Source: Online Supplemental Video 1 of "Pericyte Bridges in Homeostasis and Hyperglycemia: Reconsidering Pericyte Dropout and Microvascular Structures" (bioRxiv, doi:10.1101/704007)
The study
The authors examine pericytes, the cells that enwrap capillaries, and how they are arranged relative to the vessels in mouse tissues, mainly the retina, in healthy animals and under conditions relevant to diabetes.

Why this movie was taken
Most of the study uses fixed tissue, so the authors turned to live imaging of the corneal limbal vessels, a vascular bed at the border of the sclera and cornea. It is filmed in vivo in an adult Myh11-CreERT2 ROSA floxed STOP tdTomato mouse, 2 days after a silver nitrate burn to the cornea, used to provoke an angiogenic response. Red: tdTomato in tamoxifen-induced Myh11-lineage cells (pericytes; smooth muscle cells also belong to this lineage). Green: perfused isolectin IB4, labelling vessels. Single two-colour panel, scanning confocal, 10X/0.3 objective. Frames are about 2.5 min apart; the file repeats frames (about 28 distinct). No clock or scale bar is printed. The supplement describes Videos 1 and 2 identically.

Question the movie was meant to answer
What do the red cells and their processes do over time, relative to the green vessels?

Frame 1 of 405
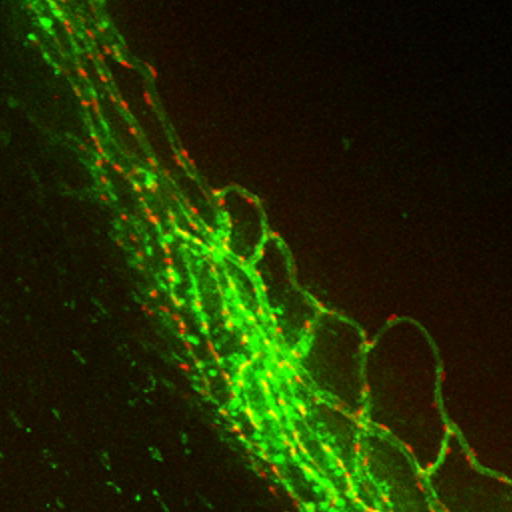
The limbal vessels feed the rim of the cornea, whose centre must stay vessel-free to remain transparent. Endothelial cells form the tubes, which the perfused isolectin IB4 labels, while pericytes sit on the outer wall, where they share basement membrane with the endothelium and help stabilise it. After a silver nitrate burn, injured tissue and recruited leukocytes typically release VEGF and other signals that can loosen this partnership and drive sprouting toward the wound. The movie asks whether tdTomato-positive cells stay on their vessels, migrate, or extend processes away from them.

Two days after the burn, the plexus still has an orderly layout: long parallel vessels, probably including the limbal arteriole-venule pair, run along the limbus, and slender arcades loop into the otherwise avascular tissue, presumably the corneal side. Myh11-lineage cell bodies dot nearly every vessel at intervals, including the outermost loops. In uninjured limbal vessels this driver marks NG2-positive pericytes as well as smooth muscle (PMC6393549). Rounded IB4-positive bodies crowd between the vessels in the dense part of the band; they are probably macrophages or other leukocytes, which IB4 can also bind, although leaked lectin could contribute.

The arcades are closed loops without obvious sprout tips. The finest pericyte processes are beyond this magnification, but coarser ones show: on the scleral-side margin one mural cell is linked crosswise to a tdTomato-positive cell on the neighbouring vessel, and on an upper arcade a faint stub just clears the wall.

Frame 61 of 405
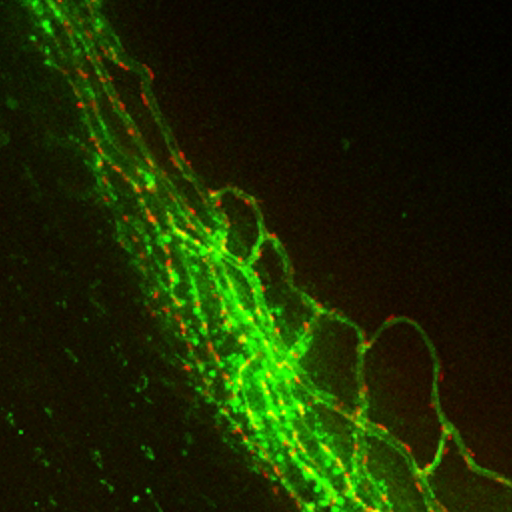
Over these first ten minutes most mural cells hold their places, but a few already reach off the wall. On one upper arcade a thin tdTomato-positive process projects straight out from the loop's convex face by about the width of a cell body; it is clear from 2.5 minutes and still there at ten. On the lower arcades, a small tdTomato-positive body separates from the cell at a branch point between about 2.5 and 7.5 minutes and then sits just off the vessel. On the scleral margin, the crosswise mural cell edges slightly outward while a process still joins it to its neighbour on the next vessel. Neighbouring mural cells stay fixed to the branch points, so the slight displacement of vessels and cells together is eye movement and does not explain these changes.

The process could be probing the matrix, or be the leading edge of a cell about to follow it. Rearrangement within minutes is quick: in adult mouse brain, regrowth of pericyte processes after loss of a neighbour is followed over days (PMC9547063).

The endothelium is steady: the loops stay closed and continuous, with no new sprout or regressing segment. The rounded IB4-positive cells remain crowded in the dense limbal band, with no clear migration toward the cornea; overlap there prevents reliable tracking of individuals.

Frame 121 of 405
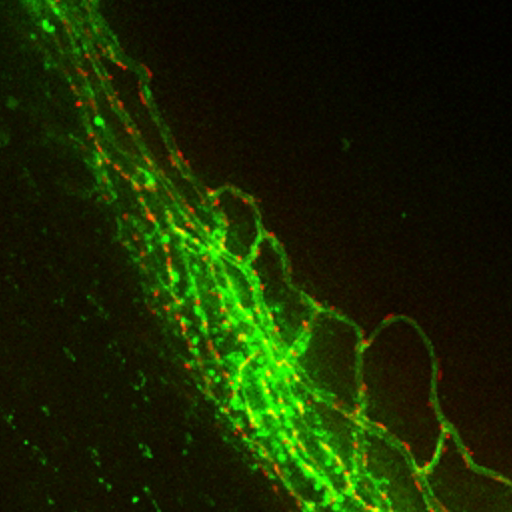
The most mobile cells over these ten minutes are the rounded IB4-positive ones, while the mural cells mostly keep the arrangement they had. In the limbal band away from the dense knot, a bright rounded body appears along a vessel line and is next seen farther along it, then holds that place through the remaining frames. If it is one cell, fast displacement followed by arrest would fit a leukocyte carried or rolling in the lumen and then adhering, as inflamed venules are known to support; however, sampling every 2.5 minutes cannot prove identity or whether it lies inside the vessel. Beside the dense knot, a second rounded body leaves the knot's edge in short steps and comes to rest next to a solitary one, a pace that suits crawling. Such movements favour cells over leaked lectin for at least some of these bodies. On the knot's corneal edge another rounded body stays joined to the vessel by a short IB4-positive stalk.

The thin tdTomato-positive process on the upper arcade persists without lengthening. On the next arcade a small, dim tdTomato-positive body against the outer wall becomes more distinct, though a focus change could contribute. The scleral-margin cell stays linked to its neighbour and moves no farther. The endothelial loops stay closed. Mural extensions can therefore stay stable for at least ten minutes while inflammatory cells move around them.

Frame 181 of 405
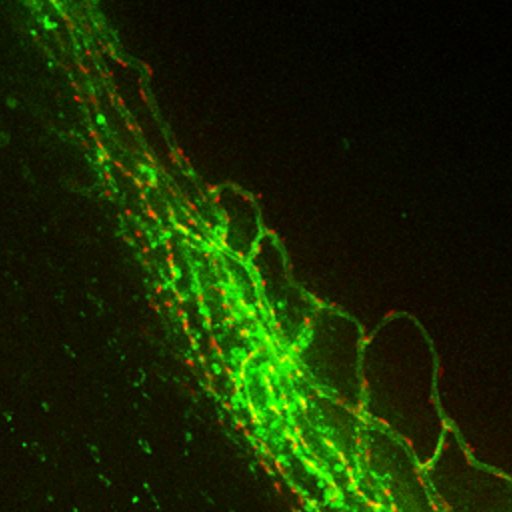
A mural cell on the upper arcade now shifts mass off its vessel. Its thin tdTomato-positive process swells at about 22 minutes, and by 30 minutes a rounded body stands just outside the loop, with only a faint link back to the wall. The larger tdTomato-positive cell on the loop beside it keeps its place. The order, process first and body second, suggests a soma moving along its own leading process, though a second cell emerging from above or below the tube would look similar. On the next arcade, a small body that lay against the outer wall steps clear of it at about 25 minutes. Most nearby mural cells keep their positions and the loops stay closed, so tissue drift explains neither event.

Not every departure persists. The small body below the lower branch point draws back against the junction cell by about 27 minutes. The scleral-margin cell begins to edge outward again, still joined by its process to the cell on the neighbouring vessel.

The IB4-positive cells are still active. The body lodged along the limbal vessel keeps its place, which fits firm adhesion, or a cell held just outside the wall. The pair beside the dense knot draws into contact, and the stalked body on the knot's corneal edge becomes separate and round, as expected of a leukocyte leaving the wall, though its stalk may have slipped out of focus.

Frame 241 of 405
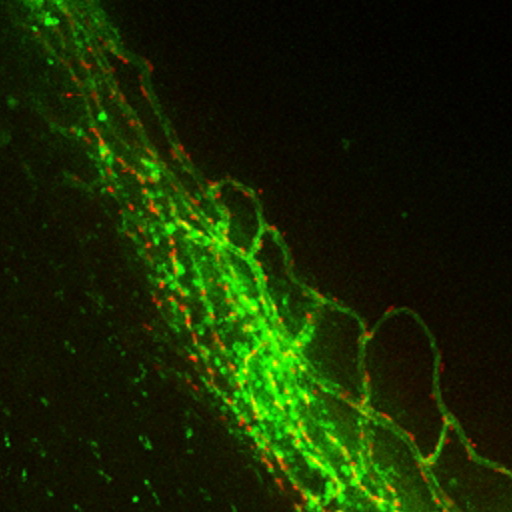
The tdTomato-positive cell on the scleral-side margin now pulls well away from its vessel. It has been edging outward for some time, and in these ten minutes, mostly between 32 and 38 minutes, its body moves about one further cell length, against the drift of the tissue. The process joining it to the mural cell on the neighbouring vessel lengthens and thins into a tail. Neighbouring mural cells and the lodged IB4-positive body keep their relative places, so eye movement explains it poorly, although a focus change that exposes a different part of the cell could contribute.

A soma standing off the endothelium while a process still reaches a vessel is the geometry of a pericyte bridge, here apparently one under strain. Contraction, loss of local adhesion or active crawling could each drive it. The tail looks faintest at its vessel end, where the attachment may be weakening.

On the upper arcades, the two tdTomato-positive bodies that stepped out remain outside their loops, rounded and near the wall, so their displacement lasts beyond a single frame. Most other arcade mural cells hold their spacing, and the endothelial loops stay closed. The IB4-positive body freed from the dense knot lengthens beside it, as a crawling cell would.

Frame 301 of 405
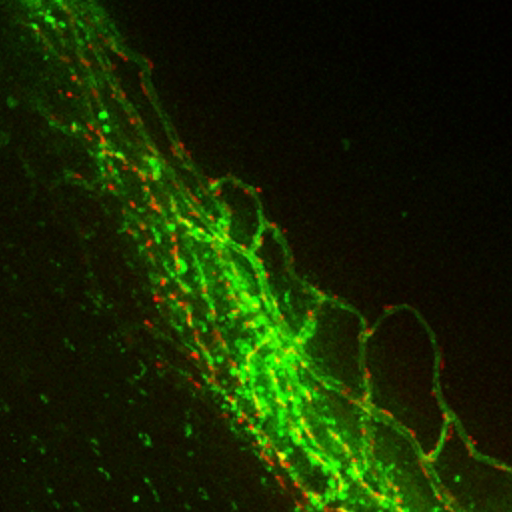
The tdTomato-positive cell on the scleral margin stays displaced but pulls no farther away. Its process loses visible contact with the neighbouring vessel at about 45 minutes, and what remains at 50 is a short tail on the cell body, pointing back toward the vessel. Detachment or retraction would explain the gap, although the process may also have thinned below detection or left the focal plane: mural cells farther along this margin brighten without moving. A small tdTomato-positive body on the far side of the cell also brightens and shifts around it.

On the lower arcades, the small body at the branch point comes off the vessel a second time. By about 43 to 45 minutes it reaches the mural cell on the adjoining limb, and at 50 minutes tdTomato-positive material forms a short chain between junction and neighbour. Mural cells here apparently extend and make contact across a gap within minutes. On the upper arcades both displaced bodies remain outside their loops, which stay closed.

IB4-positive cell traffic probably continues. A second rounded body is now next to the one lodged in the limbal band, which itself stays put. An adherent leukocyte on activated endothelium could favour further arrests nearby, though focus could also have revealed a cell already there.

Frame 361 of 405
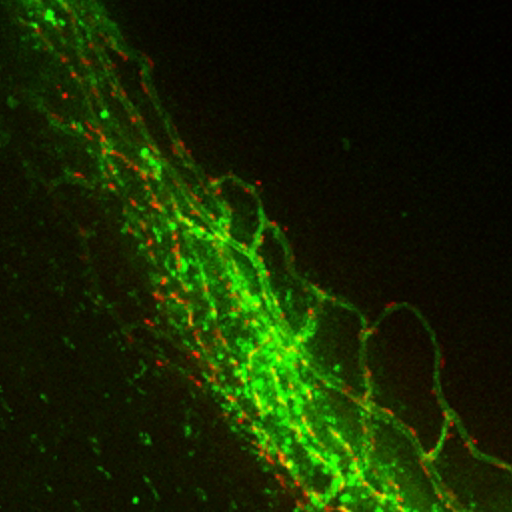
Mural cells at several sites keep changing shape and position while the endothelial loops stay closed. The displaced tdTomato-positive cell on the scleral margin moves outward again; at about 55 minutes it stretches until it meets its small companion, then rounds up by 60. Only a short tail still points back toward the vessel, so no bridge spans the gap. On the upper arcade, the outer body shifts by slightly less than its own length along the loop's convex face between 50 and 55 minutes, and a thin tdTomato-positive process is again visible at its former site. On the lower arcades, the chain below the branch point resolves by 55 minutes into one body near the junction and one on the adjoining limb, so that contact was brief. The mural cell at the base of the outermost loop pushes a short lobe off the wall from about 52 minutes. Most other arcade cells hold their spacing.

Leukocyte-like traffic continues, and not every arrest lasts. The second rounded IB4-positive body disappears within about five minutes from beside the lodged one, which stays. This fits weak adhesion followed by release into flow, or crawling away. A rounded body in the avascular tissue between the lower arcades is also gone, while another appears between the dense knot and the arcades at the end. An IB4-positive streak fills part of a deep scleral vessel in one frame only, probably a labelled cell carried in flow.

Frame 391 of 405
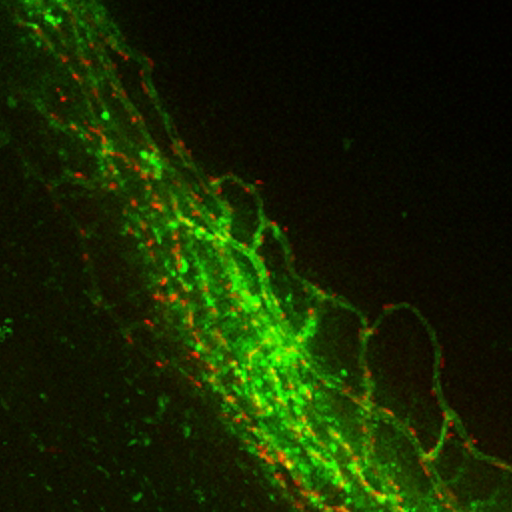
A leukocyte-like cell now seems to be crawling through the tissue between the dense knot and the lower arcades. The rounded IB4-positive body that had just appeared there advances toward the nearest arcade in two similar steps, covering slightly more than its own length in five minutes while the mural cells around it hold still. That slow, steady progress suits amoeboid migration through matrix better than transport in flow, although an unresolved vessel could lie beneath it. The bright body lodged along the limbal vessel stays put.

The displaced tdTomato-positive cell on the scleral margin shifts outward by less than its own length and keeps only a fading stub toward its vessel, so a lasting bridge is not shown. Mural cells spaced along a faint scleral vessel come into view as focus changes.

On the upper arcades both displaced bodies remain outside their loops, and the outer one flattens and draws out a short tail, so it is still changing shape. A thin process still projects from the wall beneath it. The lobe at the base of the outermost loop persists. The loops stay closed, and most mural cells remain in place. Over 65 minutes, then, a minority of mural cells reach, step off or shift while the vessel layout persists; what happens to these vessel segments over days is untested.

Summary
Limbal endothelium forms closed loops feeding the corneal rim, and Myh11-lineage mural cells sit on their outer walls. After the burn, inflammatory signals probably activate endothelium, recruit leukocytes and may loosen mural attachment. Over about 65 minutes the loops kept their layout, without detectable sprouting or regression.

Most mural cells held their places, but a minority were active from the start. On an upper arcade a thin tdTomato-positive process was out by 2.5 minutes, swelled at about 22, and by 30 a rounded body stood outside the loop. On the next arcade a small body stepped off the wall at about 25 minutes. On the lower arcades a body at a branch point left and returned twice, briefly touching its neighbour. A scleral-margin cell moved outward by roughly three cell widths, trailing a process.

Rounded IB4-positive cells, probably leukocytes, were also mobile. One lodged along a limbal vessel by about 15 minutes and stayed; a neighbour seen at 50 minutes was soon gone. One came free of the dense knot, and another apparently crawled through tissue near the lower arcades at the end.

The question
Largely answered for coarse movements. Most tdTomato-positive cells remain on their vessels, while a few extend processes, move partly or wholly off the wall, and sometimes return, all within an hour. The upper-arcade process is clear in frame 61 and has become a separate body by frame 181, still outside in frame 391. The scleral-margin cell is linked to a mural cell on the neighbouring vessel from frame 1, stands off on a long process in frame 241, and has only a short tail from about frame 286. That is a bridge-like link that stretches and then loses visible contact, not a bridge that lasts. Neighbouring mural cells stayed put, so drift is not the explanation, but focus did change, depth was not recorded, and the label includes smooth muscle. Without an uninjured control (the companion recording is also two days after a burn), the burn cannot be named as the cause.

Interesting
1. On the upper arcade the process came first and the rounded body second, while a larger mural cell beside it stayed on the loop. A soma may travel along its own leading process, which would be one way to build a bridge. A second cell emerging from behind the tube, division or shedding are alternatives. Moderate confidence in the sequence, low in the mechanism. Sparse multicolour labelling, a nuclear reporter and high-resolution z-stacks would test this.

2. Mural contacts looked reversible: the lower branch-point body left, touched its neighbour and returned, and the scleral cell, after losing its link, met a small companion already faintly present in frame 1. Mural cells may probe for new partners before committing. Low to moderate confidence, because focus could hide a thin link. Following the same cells for a day in three dimensions would show whether any contact becomes a stable bridge.

3. Bodies separate while the underlying loops stay open, so brief local loss of mural contact may not destabilise endothelium. Moderate confidence over an hour, none beyond. Knocking out Oct4 in Myh11-lineage cells reduced their density and increased leakage by day 3 after an alkali burn (PMC6393549), so longer loss may matter. Following the same segments for days, with tracer leakage and basement-membrane staining, would test it.

4. Some IB4-positive cells arrest, one leaves, and others seem to crawl outside vessels, suggesting that only some adhesions mature. Moderate confidence for motility, low for location. Myeloid reporters, a luminal tracer, faster imaging and integrin blockade would identify the cells and show whether they influence mural detachment.

